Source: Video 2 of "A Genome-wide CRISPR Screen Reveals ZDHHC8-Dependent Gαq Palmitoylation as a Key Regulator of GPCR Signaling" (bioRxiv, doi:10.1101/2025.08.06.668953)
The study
The authors use cultured Drosophila S2R+ cells that stably express the adipokinetic hormone receptor (AkhR, VHH05-tagged), a Gαq-coupled receptor. They add its peptide ligand AKH, examine calcium, cell shape and actin, and use a genome-wide CRISPR knockout screen to look for genes the pathway needs.

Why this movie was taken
It belongs to the basic description of live cell morphology after ligand or vehicle. According to the text, this is the vehicle (DMSO) condition, paired with an AKH-treated movie. The video has no descriptive caption, and the text numbers the neighbouring videos inconsistently, so the treatment is likely but not certain. Single panel, greyscale transmitted light (brightfield in the legend, phase contrast in the methods), no fluorescent marker. 25 frames; the interval is not given, though the related figure covers about 180 s. The scale bar is labelled 80 pixels, with no micrometre calibration. The moment of addition is not marked.

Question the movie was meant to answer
What do the shape, surface and position of AkhR-expressing cells do over the recording after DMSO is added, and do they change at all?

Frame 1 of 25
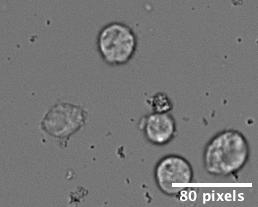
These S2R+ cells, a semi-adherent Drosophila line of haemocyte-like character, have been engineered to carry AkhR, the receptor through which the fat body normally senses AKH. In known Gαq signalling, bound ligand lets the receptor load Gαq with GTP. Gαq activates phospholipase Cβ, and the resulting IP3 releases calcium from the ER. Gαq can also engage Rho activators, so actomyosin tension and cell shape may change within seconds to minutes. The vehicle, probably DMSO here, supplies no agonist, so this recording should show how much these cells change by themselves.

At the start, four cells are rounded and thick, with smooth, continuous margins and granular interiors, consistent with cortical tension dominating over weak adhesion. The largest is oval, and its smoother central zone is probably the nucleus. A fifth cell has much lower contrast and an irregular edge with short projections. It is probably spread thin on the substrate, although a dying cell that has lost cytoplasm could look similar. The smallest round cell touches a dark granular body, probably a dead-cell remnant, and has a pale bump on its flank that could be a bleb or attached material. None of the other rounded cells shows obvious blebbing. Calcium and receptor activity are not reported here.

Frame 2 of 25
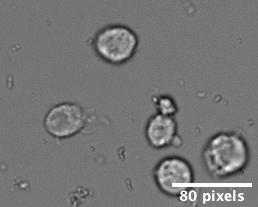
These cells reshape their surfaces even without intended agonist, so rounding does not mean a quiet cortex. The uppermost cell has gone from nearly round to broader and slightly angular. The largest has lost its clean oval and become lobed, with a faint fringe at its upper edge. Local shifts in actomyosin tension and membrane-cortex attachment could cause this; nothing here identifies Gαq signalling. The small cell's flank bump is gone, and a larger pale bump stands on its opposite side. One bleb may have retracted while another formed, but cell rotation or loosely attached material would look similar.

The low-contrast cell now has a smoother oval body with delicate, veil-like material on one side: perhaps a ruffle or thin lamella, or membrane shed by a damaged cell. The lowest cell remains round, so the changes are not uniform. A focus shift also alters the debris, so the largest cell's new dark inclusions need not be newly formed vacuoles.

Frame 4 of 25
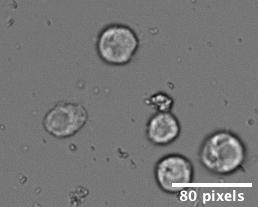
The cells deform their cortex locally and then recover, as expected if membrane-cortex attachment fails or tension shifts in small patches before actomyosin restores the contour. The small cell loses its flank bump, briefly draws out a blunt point on the opposite side, and is round again by frame 4. The lowest cell, quiet earlier, develops a notch in one flank that closes by the next frame, while the largest cell regains its round outline. Bleb retraction could explain the lost bump, but cell rotation or detachment of loose material could too.

The low-contrast cell no longer shows its veil. Its body first tapers toward that side, then fills out into a broader oval, with a rounded, nucleus-like zone at the opposite end. This favours a transient protrusion of an intact cell over shed membrane, and weakens the dying-cell reading. All five cells stay essentially in place, so this is surface remodelling without migration, and no coordinated response to an addition is evident.

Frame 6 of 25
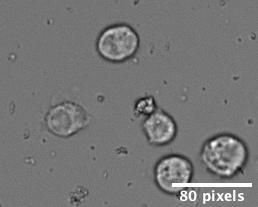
The cells are probably pushing out short-lived, thin membrane folds. Between these two frames the small cell and the largest cell both grow a ragged, veil-like fringe on one side, and by frame 6 it has largely gone. Ruffles fit this better than round blebs. In other S2-type cells, Rac, SCAR and Arp2/3 build such sheets without a GPCR agonist, though actin is not visible here. Two cells fringing together might hint at a shared disturbance, such as fluid flow, but the lowest cell stays smooth.

The small cell draws into a teardrop toward the dark body and keeps that taper as the body swings around its edge, suggesting a real adhesive tether; which one pulls is unclear. The uppermost cell makes a brief corner, then settles into an oval, while the low-contrast cell tapers again at its earlier protrusive side. Dark inclusions in the largest and lowest cells persist through the last two frames, so they are probably real vesicles or droplets, although focus affects their visibility.

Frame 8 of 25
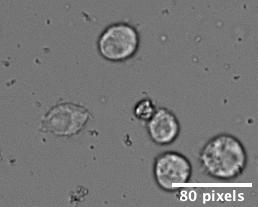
The low-contrast cell is the most active here, cycling between a ragged and a smooth edge while staying in place. It puts out short, spiky projections along the side away from its nucleus-like zone, and one frame later these are gone, leaving a lens-shaped body with two pointed ends and a small fringe at the nuclear end. Protrusion has thus appeared at both poles, so the cell shows no stable front. Actin-driven ruffles or short filopodia pulled back toward a few adhesions would fit, and the repeated recovery further argues against a dying cell.

The small cell loses its taper toward the dark body, briefly points the opposite way, then becomes oval. It still touches the body, so contact does not require a drawn-out neck.

The largest cell is briefly angular, then round with a faint fringe on one flank. Its inclusions shift but stay mostly beside the probable nucleus. The uppermost and lowest cells change little, so remodelling remains cell-by-cell, without shared contraction or blebbing.

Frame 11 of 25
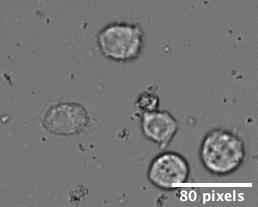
The small cell shifts from a round, tension-dominated form toward a protrusive one. It first pushes a pale lobe alongside the dark body, loses it, then extends a narrow process from the opposite side that reaches or nearly reaches the lowest cell. By frame 11 the process ends short of that neighbour, and the cell is angular with a weaker dark rim and a footprint about a tenth larger than at frame 8, so it has probably flattened. The straight edges suggest membrane pulled taut between a few attachment points. Local actin assembly would explain the process better than a round bleb, although a drawn-out membrane tether is possible: the lowest cell raises a small notched peak facing the small cell at frame 9, close to where the process arrives at frame 10.

The uppermost cell keeps a corner for two frames, then roughens around much of its margin. The largest extends a thin projection that becomes faint, and the low-contrast cell turns ragged, then oval with fine outlying threads. The lowest cell loses its peak, forms a corner on one flank and by frame 11 has swapped it for one on the opposite flank. Remodelling is therefore more widespread than before, but its differing forms and timing still argue against a shared contraction; this timing cannot exclude a response to the addition.

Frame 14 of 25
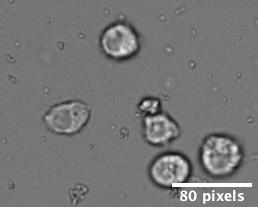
The small cell redirects its protrusion instead of building on one stable process. Its narrow process toward the lowest cell is gone by frame 12, and a thin, curved veil spreads from the flank facing the largest cell. This becomes a ragged remnant beside a more compact body, then a broad lobe in frame 14. Protrusion persisting on one flank through a sheet-like stage suggests local branched-actin assembly with partial retraction, though the final lobe could be a bleb. The cell stays against the dark body throughout, consistent with adhesion there.

The uppermost cell loses its rough corner and becomes smaller in outline and rounder, probably as cortical tension pulls it in. The low-contrast cell bristles with short spikes, then smooths into a lemon shape with a darker rim; it may have thickened, but changed focus also affects rim contrast. The lowest cell makes a brief corner and later a faint, pale fringe toward the largest cell. A dark branched clump, floating free near it at frame 11, now sits on its far margin, so this sticky cell has probably picked up a particle; nothing shows engulfment. Two cells rounding while others protrude still does not indicate a uniform response.

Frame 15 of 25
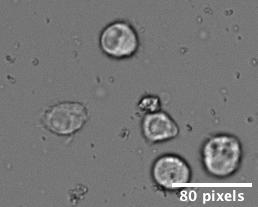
The small cell merges its new lobe into the main body instead of pinching it off or fully withdrawing it. In frame 14 the lobe is set off from the granular cytoplasm by a visible boundary; one frame later that flank is a smooth, blunt taper toward the largest cell, with nearly straight sides. Cytoplasm probably moved into the protrusion while cortical tension pulled the margin taut between its tip and the contact with the dark body. A bleb that rebuilt its actin cortex could look similar, so the lobe's origin remains open.

The low-contrast cell again shows fine threads, at its nuclear end and along one side, either filopodia or retraction fibres. Its rim fades in the same frame, so any thickening suggested at frame 14 was brief or a focus effect. The largest cell smooths a rough flank, the lowest loses its faint fringe, and the uppermost stays round. The cells still act independently.

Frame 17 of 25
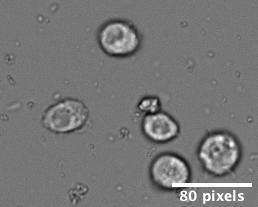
The small cell draws its protrusion back into the body, as expected if cortical tension wins once local actin assembly stops or an attachment lets go. Its straight-sided taper becomes a teardrop at frame 16 and a smooth egg by frame 17, with no fragment shed. It still touches the dark body, so that contact outlasts the protrusion.

The largest cell rounds up at frame 16 with a tiny spike on the flank facing its neighbours, then flattens that flank and bears short spikes elsewhere by frame 17. Filopodia or fine ruffles probably come and go over an otherwise tense cortex. Its inclusions change arrangement too, through vesicle movement, cell rotation or a different focal plane.

The low-contrast cell goes from a ragged teardrop, pointed at its nuclear end, back to a smooth oval with a clear nucleus-like zone, another reversible cycle. The thick cells' broader dark rims at frame 17 accompany a focus change, so they are not evidence of shared contraction.

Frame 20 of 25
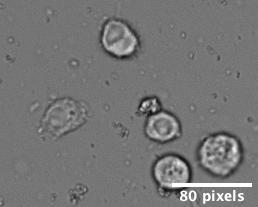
The low-contrast cell now shifts protrusion toward its nuclear end, probably by extending a thin actin-rich lamella anchored at a few points. Its smooth oval first roughens, then puts out threads at that end in frame 19, and by frame 20 the end has broadened into a ragged, angular skirt. Retraction fibres could explain the threads, but not easily the wider outline. The cell has reversed such changes before, so this need not be lasting polarity.

The uppermost cell narrows at its nuclear end and grows fine short spikes around much of its margin at frames 19 and 20, probably filopodia or retraction fibres; earlier frames in comparable focus lack them. The lowest cell raises tiny spikes facing the small cell. Granular material on its far margin is more likely a stuck particle than a ruffle, because a similar dark clump drifted onto that side at frame 12. The largest becomes faintly polygonal, suggesting uneven cortical tension. The small cell stays compact against the dark body, with a tiny flank bump that may be a bleb or attached material. Its footprint is roughly a tenth above its first-frames average, so its clearer nucleus may reflect slight flattening as well as focus. Surface activity now involves most cells, but in different forms, with no migration or collective rounding.

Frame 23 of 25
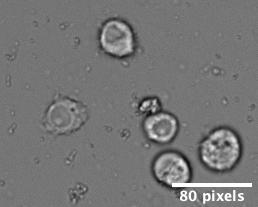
The low-contrast cell takes back its lamella almost as fast as it made it, so this was another brief protrusion rather than lasting polarity. Its angular skirt collapses to an oval by frame 21, with a wisp lying just outside the margin, and by frame 22 only small threads remain at the nuclear end. By frame 23 the cell is more rounded with a scalloped edge, probably where retracting membrane still holds at small attachments; its sharper nucleus may be partly focus.

The uppermost cell forms a corner, relaxes, then forms another opposite its nucleus, and it keeps its coat of fine spikes through all three frames. These spikes outlast the brief fringes seen before, so they may be filopodia or retraction fibres with more stable attachments. The small cell loses its flank bump and roughens on the opposite flank in frame 21, then rounds up against the dark body while keeping its slightly enlarged footprint. The granular clump on the lowest cell's far margin flattens into a dark patch along the rim, consistent with a particle held at the surface, although the scale bar hides part of that side. The largest rounds, becomes ovoid, then roughens on the flank facing the small cell, shifting slightly as if rocking on weak adhesions. With some cells rounding while others keep spikes or ruffles, a shared contraction is unlikely.

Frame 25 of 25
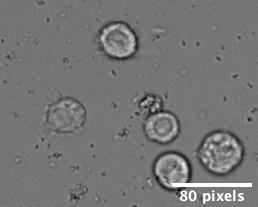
The cells end much as they began, remodelling their surfaces one by one, but two keep modest changes. The small cell, still against the dark body, forms and loses a blunt point facing the lowest cell and ends round, yet with a footprint about 12 to 20 per cent larger than in the first frames, depending on which edge is measured. The lowest cell, beside it, stays within about 5 per cent by the same comparison, so focus alone does not explain it; slow flattening or weak spreading is likely. The uppermost cell loses its corner but keeps fine spikes, now also on the opposite flank, and its outline is still slightly smaller than at the start.

The low-contrast cell switches sides again: in frame 24 it raises a ragged, thread-bearing fringe opposite its nuclear end, where frame 20 had the skirt, then becomes nearly round by frame 25 with only a few fine threads. Actin-driven protrusion that repeatedly fails to stabilise would explain this. The largest rounds up, then becomes angular, with a small point toward its neighbours.

Across the recording, all five cells shift by only a fraction of their own width and recover from local deformations, without collective contraction, broad spreading or persistent blebbing. That fits a vehicle baseline, but shape alone cannot exclude Gαq or calcium signalling, or confirm the treatment.

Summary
AkhR is a Gαq-coupled receptor. In known signalling, bound AKH activates Gαq and phospholipase Cβ, IP3 releases ER calcium, and Gαq can also engage Rho activators that tighten actomyosin. No agonist is expected here, so the cells probably show their resting balance of cortical tension, weak adhesion and intermittent actin assembly.

At frame 1, four cells are thick and rounded, and one is low in contrast and probably thinly spread. The small cell forms a teardrop against a dark body at frame 6, sends a narrow process toward the lowest cell at frames 10 and 11, then makes a lobe on another flank at frame 14 and resorbs it into a smooth egg by frame 17. It ends round, with a footprint some 12 to 20 per cent larger than at the start. The low-contrast cell protrudes and recovers repeatedly, including a skirt at frame 20 that is lost by frame 21, and is nearly round at frame 25. The uppermost cell contracts slightly in outline around frame 14 and carries fine spikes from frame 19 onward. The other cells ruffle or corner briefly. If the recording lasts about 180 s like the related figure, frames are roughly 7 s apart; this is unconfirmed.

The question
The movie answers this partly. The cells do change: their outlines and surfaces remodel locally, mostly reversibly and out of step, while their positions shift by less than about a fifth of a cell width. Frames 1, 6, 14, 17 and 25 show this best, with the small cell's lobe at 14 and recovery at 17 the clearest example. Two modest changes last: the small cell's larger footprint and the uppermost cell's spikes. No collective contraction, broad spreading, persistent blebbing or migration appears. The low-contrast cell ends rounder than it began, but its repeated cycles make a lasting change doubtful.

The companion recording of the same length, probably the AKH condition, looks very different: its cells become lobed, blebbed and compact and press against one another. That contrast supports reading this movie as the vehicle baseline. However, treatment and addition time are uncertain in both, only five cells are visible here, focus varies, and neither calcium nor actin is reported, so DMSO's effect cannot be isolated.

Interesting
1. The low-contrast cell protrudes from different sides without keeping a front (frames 8, 20, 24). Its Rac and Arp2/3 activity may be excitable but fail to stabilise polarity. I am confident of the switching, much less of the mechanism. Image LifeAct and a Rac sensor with faster sampling, then deplete SCAR or Rac.

2. The small cell stays against the dark body throughout, sometimes tapering toward it (frame 6), without engulfing it, and the lowest cell picks up a drifting clump at frame 12 that may remain as a dark patch on its rim at frame 23. This could be stalled phagocytosis, since S2-type cells are phagocytic, or passive sticking. The contacts are clear; their nature is a guess, and the later patch could be a different particle. Label membrane and phosphatidylserine, deplete Draper, and follow for longer.

3. The small cell's lobe merges into its body (frames 14 to 17), perhaps a lamella filled by cytoplasm or a bleb rebuilding its cortex, and the cell stays slightly wider afterwards. I am fairly sure of the resorption and the widening, unsure of the lobe's origin. Image actin, myosin II and membrane together, and compare Arp2/3 with Rho-kinase inhibition.

